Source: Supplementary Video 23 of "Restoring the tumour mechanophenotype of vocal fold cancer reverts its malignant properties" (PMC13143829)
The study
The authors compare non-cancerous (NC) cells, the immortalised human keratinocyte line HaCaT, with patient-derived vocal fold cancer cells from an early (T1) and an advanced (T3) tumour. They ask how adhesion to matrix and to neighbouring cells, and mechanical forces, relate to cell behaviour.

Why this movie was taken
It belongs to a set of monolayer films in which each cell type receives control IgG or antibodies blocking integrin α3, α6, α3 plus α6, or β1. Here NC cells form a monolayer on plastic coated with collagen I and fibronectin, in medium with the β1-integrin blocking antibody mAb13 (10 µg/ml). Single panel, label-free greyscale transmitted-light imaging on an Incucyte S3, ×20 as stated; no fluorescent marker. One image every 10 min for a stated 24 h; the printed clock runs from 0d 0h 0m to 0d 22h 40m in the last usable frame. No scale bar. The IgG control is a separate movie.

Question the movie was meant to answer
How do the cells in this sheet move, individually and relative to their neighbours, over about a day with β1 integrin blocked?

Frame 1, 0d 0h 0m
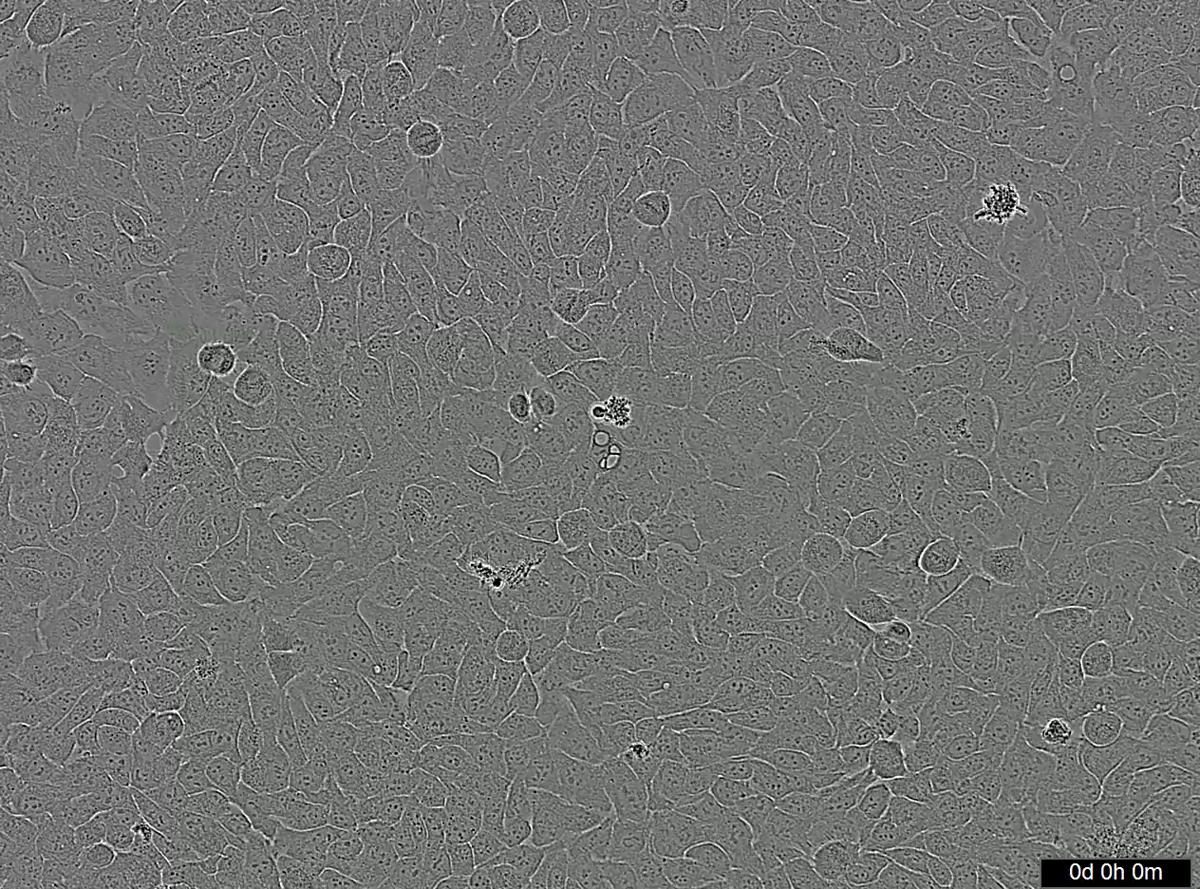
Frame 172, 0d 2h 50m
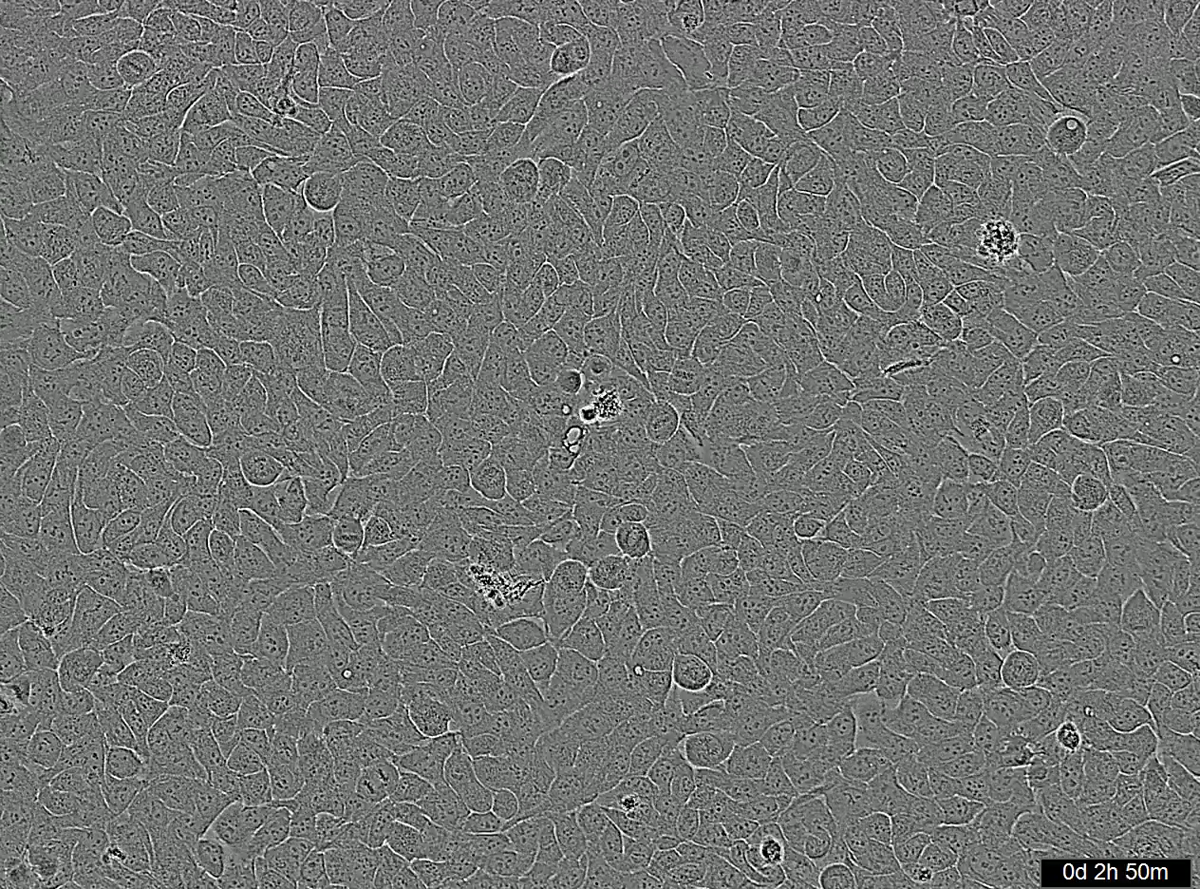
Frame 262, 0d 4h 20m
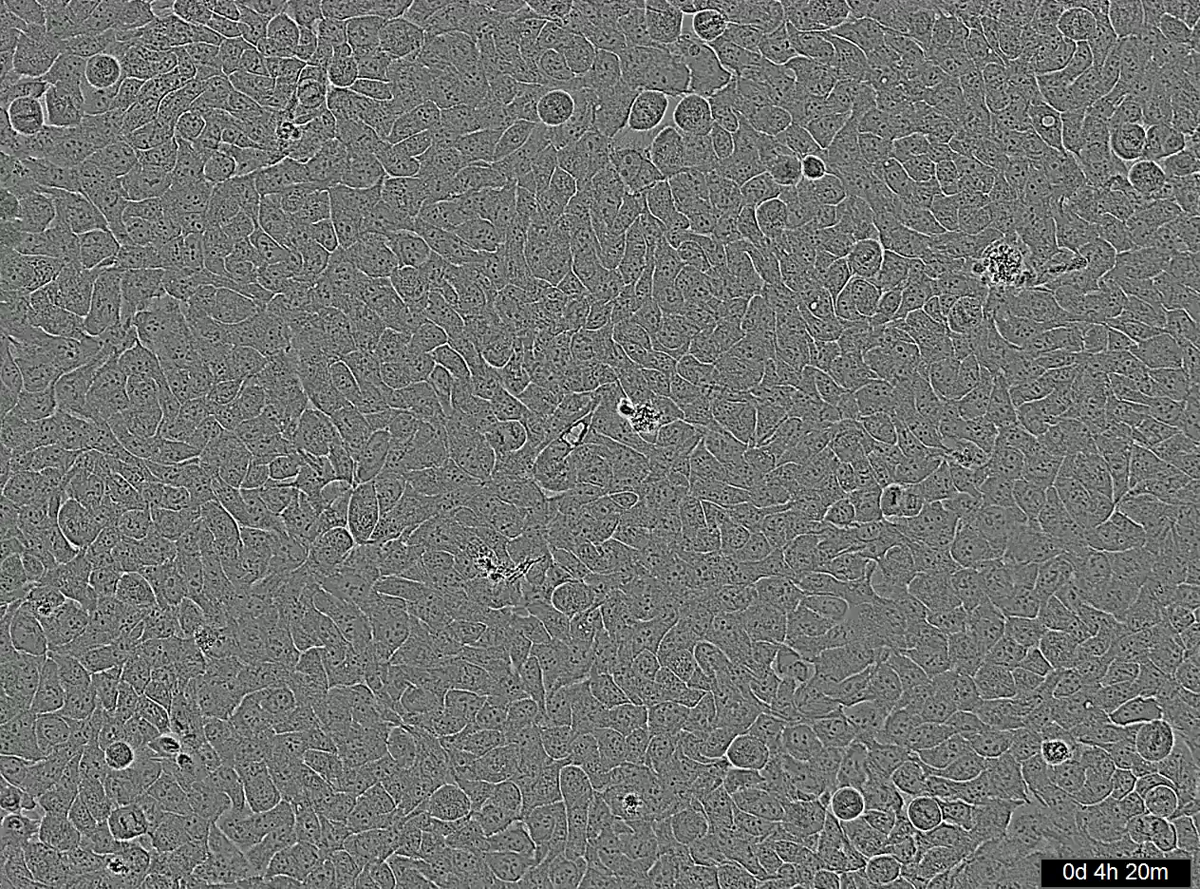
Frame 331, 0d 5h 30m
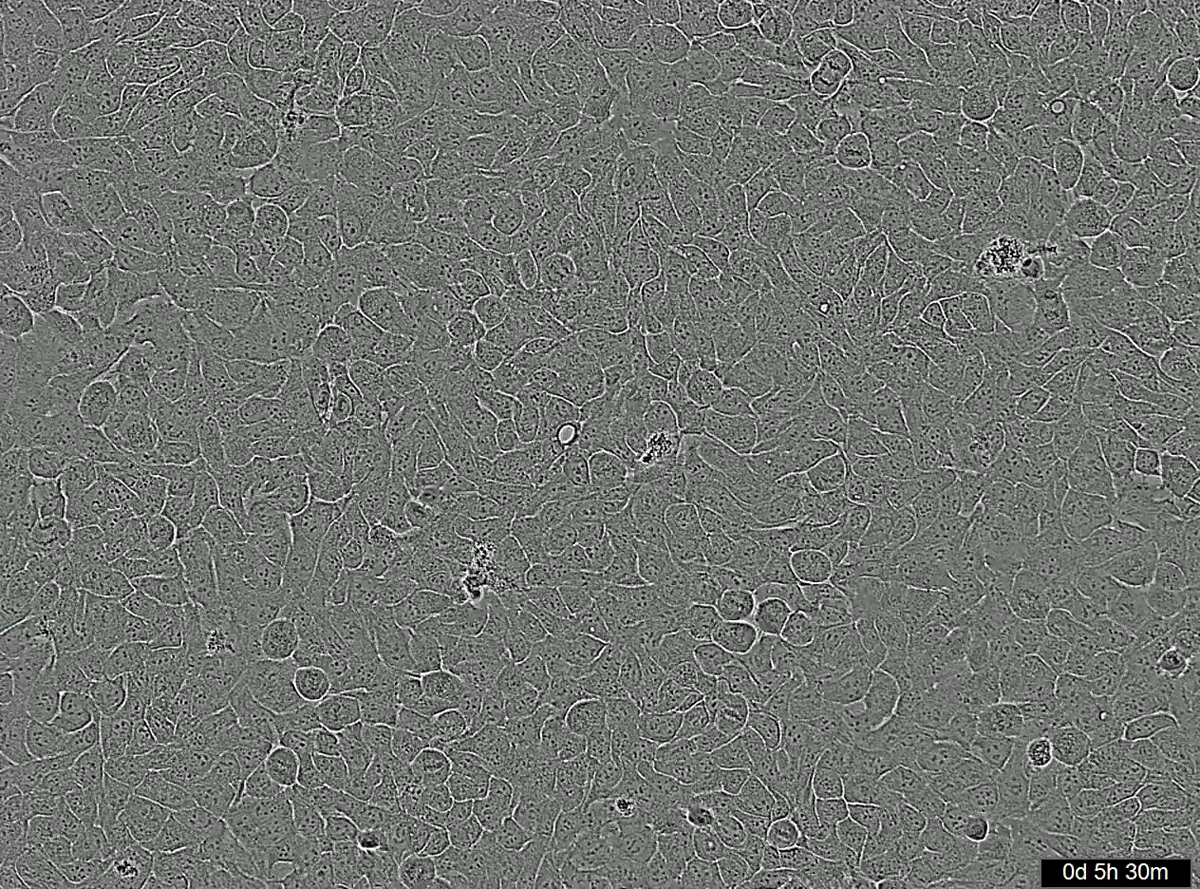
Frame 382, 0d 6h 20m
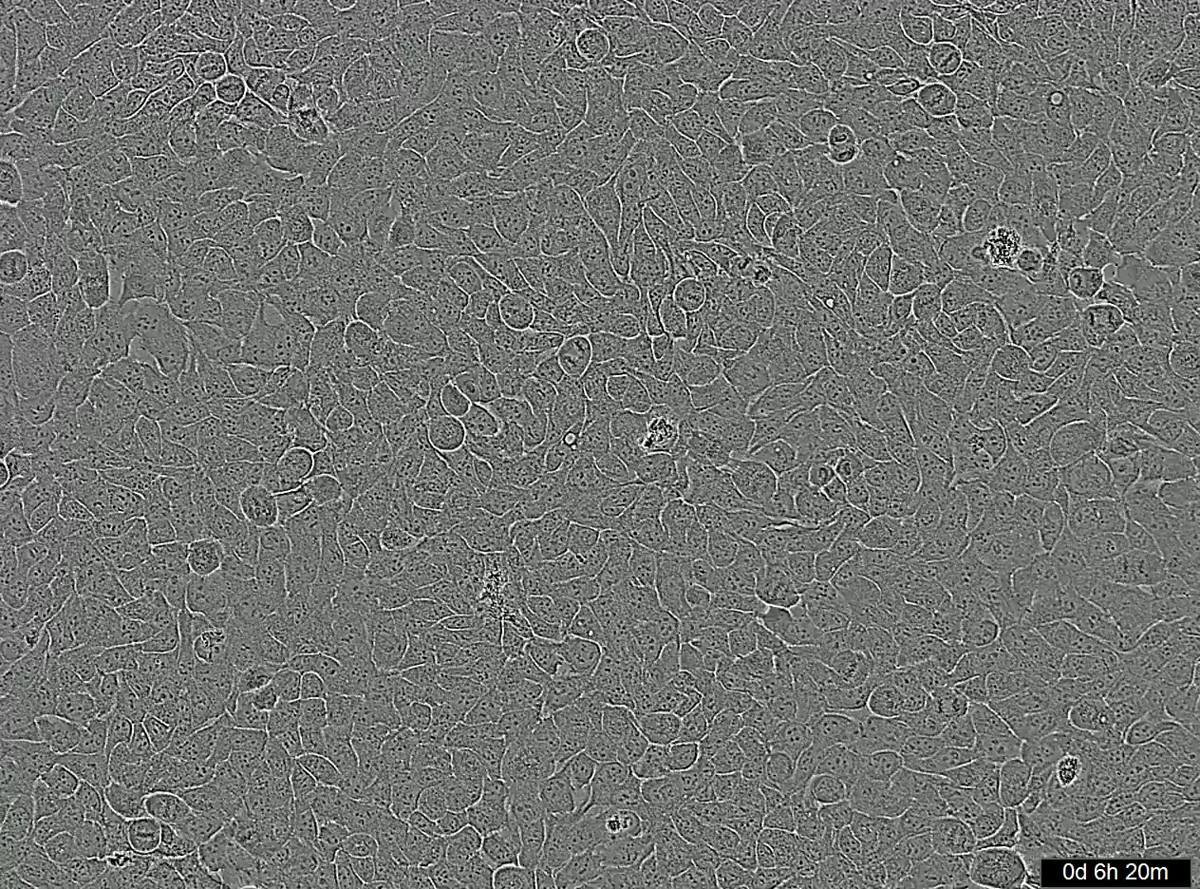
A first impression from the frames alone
Long-range flow is nearly absent although the sheet stays joined and dividing. Seen: the texture of living cells drifts together weakly for about 3 h, then moves only locally. Net displacement over the day is about one cell diameter, against about seven to eight in the IgG film (earlier comparison). The cells still spread, divide and re-cover gaps, so local protrusion is preserved while collective translation is not. Inference: coordinated flow may need more integrin traction, or better polarity alignment between cells, than local spreading does. The α3 and α3 plus α6 blocking films also lack the large flow, so the loss is not specific to β1. One field per condition limits the conclusion.

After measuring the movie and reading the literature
Blocking integrins stops a skin-cell sheet from flowing
In one film of a skin-cell sheet with the adhesion receptor β1 integrin blocked, cells jostled locally but drifted only about one cell width in a day, against about eight in the one control film; the paper already plots this difference.

Three tests this claim needs could not be done: replicate fields, traction or polarity measurements, and antibody washout. What follows describes single fields, and the cause is inferred.

Confluent HaCaT keratinocytes can flow as a sheet without any wound. The one IgG control film does so: the field moves together, speeds up until about 4-5 h, then slows. Tracers still in view at the end had moved about 335 px, roughly eight cell widths (width by eye). With β1 integrin blocked, the sheet stays joined, with dividing cells, but moves a net 46 px, about one cell width. About half of that drift falls in the first 3 h. The observation is confirmed. Large flow was missing in 3 of 3 NC films with β1, α3 or α3+α6 blocked.

The measurement is sound. An injected shift was recovered and a fast T1 film gave fast flow. Two hardware artefacts, one displaced image at 20h 10m and a shift near 12 h shared by the five NC films, hardly alter net displacement.

The interpretation needs trimming. Local motion is not spared: it is about 0.67 of control in the first 6 h, while field-wide translation is 0.15-0.35. The contrast is mostly early, because the control also slows. The α3 film moves slowly yet remains partly aligned, and correlation length falls only modestly, so misalignment alone is not established. α6 blocking keeps local speed near control, with swirls and little net translation. T1 cells with the β1 antibody flow strongly, so the finding is limited to the NC films. The β1 field does not start denser, on crops and a crude proxy. Whether traction or alignment is missing cannot be told.

The source paper already contains the finding. Its text says that blocking these integrins reduces collective motion and speeds jamming with loss of alignment. Fig. 3d shows the low β1 curve beneath the IgG peak, and Extended Data Fig. 4d the patchy alignment. Earlier papers report the same flow in keratinocytes (PMC6131553), its loss under FAK inhibitors (PMC9371707), and control of HaCaT coordination by α5β1 ligand spacing (PMC8460267).

One side result: the isolated β1 peak near 21 h in Fig. 3d coincides with the displaced image and is probably not biology. This rests on timing, since the source data were not available.

Verdict: real in these films, well measured, already reported. Interest is low.

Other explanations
1. Loss of polarity alignment with traction largely spared: 15%. For: translation falls (to 0.15-0.35) more than local motion (to 0.67); FAK inhibition elsewhere spared the initial traction rise. Against: local motion also falls by a third; the α3 film keeps polar order 0.56-0.59 without large flow; in Fig. 3e the NC conditions lie roughly on one speed versus correlation-length trend (by eye).

2. Well or field variation in a flow larger than the field: 15%. For: one field each; α6 shows high local activity with little net translation. Against: 3 of 3 wells agree and drift-corrected speed is lower too.

3. Density difference: 3%. Against: crops and spacing proxy. The proxy is crude, and the β1 film is if anything slightly sparser at the start; nuclei were not counted.

4. Stage drift or PIV failure: under 1%. Against: steps are uncorrelated between wells (r at most 0.19), the injected shift is recovered, and fast T1 flow is seen.

5. Antibody toxicity: about 1%; the sheet stays confluent with rounded dividing cells by eye, but this was not measured.

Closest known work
Nearest: PMC13143829 (source, opened), same films and conclusion. Left as new: only net displacement in cell diameters, the size of the collective versus local loss, and the artefact timing.

PMC9371707 (opened in part): serum-activated human keratinocyte monolayers show global sheet displacement, abolished by FAK, Rac1, EGFR or ERK inhibitors. Same kind of flow; differs in FAK inhibitors, not integrin antibodies.

PMC6131553 (opened in part): long-range coordinated flow in confluent human keratinocytes without a wound; no integrin blocking in the passages read.

PMC8460267 (opened in part): α5β1 ligand spacing sets HaCaT sheet speed and velocity correlation length (about 400 versus 200 µm). Differs: sheet expansion after stencil removal, ligand spacing not blocking.

PMC8784505 (not opened, search extract only): JAM-A with α3β1 in MDCK collective migration.

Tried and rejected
Two analysis runs gave no output and were redone in smaller pieces. Rejected: stage drift as the source of the IgG flow (shared 12 h shift only about 10 px); higher density in the β1 film; PIV blindness to fast motion; loss specific to β1. Not done, and the call limit is reached: nuclear counts, cell-by-cell tracking, neighbour exchange, division counts, T1 IgG and T3 films, page images of the Reporting Summary. Not possible from these files: traction, washout, replicate fields.

